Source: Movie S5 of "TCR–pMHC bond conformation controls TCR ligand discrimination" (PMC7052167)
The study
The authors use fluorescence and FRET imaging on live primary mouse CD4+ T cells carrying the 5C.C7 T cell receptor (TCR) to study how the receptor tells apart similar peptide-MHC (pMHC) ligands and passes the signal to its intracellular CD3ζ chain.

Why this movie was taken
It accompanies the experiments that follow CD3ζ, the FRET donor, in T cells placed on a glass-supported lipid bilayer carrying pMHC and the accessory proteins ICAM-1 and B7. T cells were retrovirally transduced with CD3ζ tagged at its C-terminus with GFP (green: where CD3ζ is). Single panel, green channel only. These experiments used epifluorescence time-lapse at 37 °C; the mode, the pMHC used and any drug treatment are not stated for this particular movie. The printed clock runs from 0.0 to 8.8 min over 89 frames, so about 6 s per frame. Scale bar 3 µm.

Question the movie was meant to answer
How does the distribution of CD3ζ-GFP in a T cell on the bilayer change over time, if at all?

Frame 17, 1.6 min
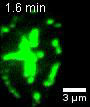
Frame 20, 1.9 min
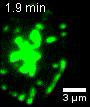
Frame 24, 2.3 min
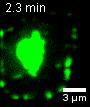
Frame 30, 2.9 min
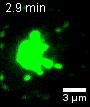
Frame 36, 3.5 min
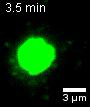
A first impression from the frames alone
A string of marginal CD3ζ clusters pivots from tangential to radial and is reeled in as one linked object. Seen: two separate marginal clusters at 2.3 min form one streak about 3 µm long at 2.5 min. It bends and turns toward the core at 2.7 min, lies end-on to the core at 2.9 min with its tail pinching off, and is part of the core by 3.0 min. Independent clusters drifting down a radial flow should arrive separately and keep their spacing. This string stays connected while it rotates, and one end leads. Known from other T cells: actomyosin arcs sweep TCR microclusters inward. Inference: the clusters share one bundle or membrane ridge that is released at one end, or the flow shears so strongly that one end is caught first. The background does not predict this linked, pivoting transport.

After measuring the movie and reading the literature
Receptor cluster chain pivots, but keeps breaking
As one T cell gathers its receptors toward the centre, a short chain of clusters at its edge swings end-on and goes in one end first, but the chain breaks and rejoins on the way, so a single tethered object is not shown.

What is missing comes first. Actin and myosin were not imaged, there is no inhibitor movie of this experiment, and no null test for pivoting was run. The one direct test of linkage, continuity of signal along the chain, came out against it. 

A T cell meeting antigen on a bilayer collects its receptors in small clusters at the contact edge and moves them to a central mass. The first reader saw two marginal clusters become a streak, swing round and be reeled in as one linked object. 

The swing is real in this one event. The line through the end beads lies at 73-89° to the radius in frames 24-26, 57-59° in frames 27-28 and about 10° in frames 29-30, and one end enters first. It is not a splice or a rotation of the whole cell. 

The lasting link is not shown. Signal between the beads falls to 44 of 255 in frame 25 and 78 in frame 29; it is continuous in 3 of 6 frames, where parts are clipped. The beads are remnants of an arc that had already broken up by frame 22. A neighbouring cluster vanishes beside the head at frames 26-27 and may have joined it. At 6 s per frame clusters can move nearly as far as their spacing, so identity is inferred. 

The tail moves about 1.4 µm sideways before going in. That is not a purely radial path, but the head shifts the same way first, and an unlinked cluster elsewhere also moves sideways and at least as fast inward. A neighbour was still, but only over frames 24-26. Local sideways flow is therefore enough. 

Of four marginal chains followed by eye in two cells, two turned toward the radius and one of those was absorbed. The other turning chain, in the TCR-labelled movie at 1.2 s per frame, drew out a radial arm that broke into dots and left its outer part at the edge. 

The best account is shear by uneven cortical flow, with clusters meeting and parting; the carrier is inferred. The nearest opened paper shows TCR clusters following cortical actin flow as it changes direction, and inner arcs are described as moving parallel as well as perpendicular to the edge. 

The source paper reports inward movement and merging; Fig 4a skips these times and the passages read mention no pivot. Its supplementary figures S9 and S10 could not be seen. What remains new is a small detail of known transport. Unsaturated CD3ζ with actin at 1 s would decide.

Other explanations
1) One mechanically linked object on a bundle or ridge released at one end (first reader), about 12%. For: continuous in frames 26-28, tail moves toward the head. Against: gaps at 25 and 29, clipping, variable separation, unlinked cluster also moves sideways, break-up in MOESM5, no actin label. 
2) Mis-linking and recomposition as the main cause, about 18%: a neighbour joins the inner end at 26→27. For: it vanishes then and the streak rises 32k→37k; links at 6 s are not unique. Against: the lab-frame axis was already turning (84, 63, 52° in frames 24-26), and the neighbour may be the cluster at (36,94). 
3) Whole-cell drift or rotation: rejected; the core centroid stays within ~2 px and another cluster moves sideways in the opposite sense. 
4) Saturation or blur bridging separate beads: contributes to apparent continuity, cannot cause the turn.

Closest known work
Nearest opened: PMC2912367 (passages): TCR clusters in Jurkat synapses follow cortical actin flow that changes direction within tens of seconds. Same: inward transport with changing direction. Left as new: only the end-on turn of a cluster chain, seen in 2 of 4 chains in two cells. 
PMC6624021 (opened, passages): condensates cross dendritic then concentric actin; arcs telescope with parallel motion; LAT condensates elongate along filaments in vitro. Differs: no chain pivot found. 
PMC5560663 (opened, passages): arcs in primary mouse T cells, citing arcs that sweep TCR clusters. 
PMC9142150 (opened, passages): arcs sweep single BCR clusters. 
PMC3275606 (opened, passages): mean TCR speed about 70 nm/s early, myosin IIA dependent; here about 80-230 nm/s for single steps. 
PMC12936205 (opened, passages): outward TCR motion in primary T cells. 
PMC3421155, PMC7870797: opened, passages, nothing closer. 
Not openable: PMC5100289 (arc paper), PMC3902181, PMC3367833.

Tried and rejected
Segmentation at two thresholds: blob angles differ from the bead axis because blobs merge and break. Automatic best-match linking gave implausible jumps (a 233-grey cluster matched to a 52-grey one), so tracks are hand-linked and non-unique. Splicing or repeats rejected; whole-cell rotation rejected. My earlier reading that the tail's sideways shift favours coupling was weakened: the head shifts the same way first, an unlinked cluster also moves sideways, and the still neighbour covers only frames 24-26. MOESM5 angles come from a shape-changing clump; its printed 10 µm bar would make the cell about 45 µm wide, so its lengths are not used. Searches for pivoting or linked TCR chains found none, covering titles and abstracts of open papers only.

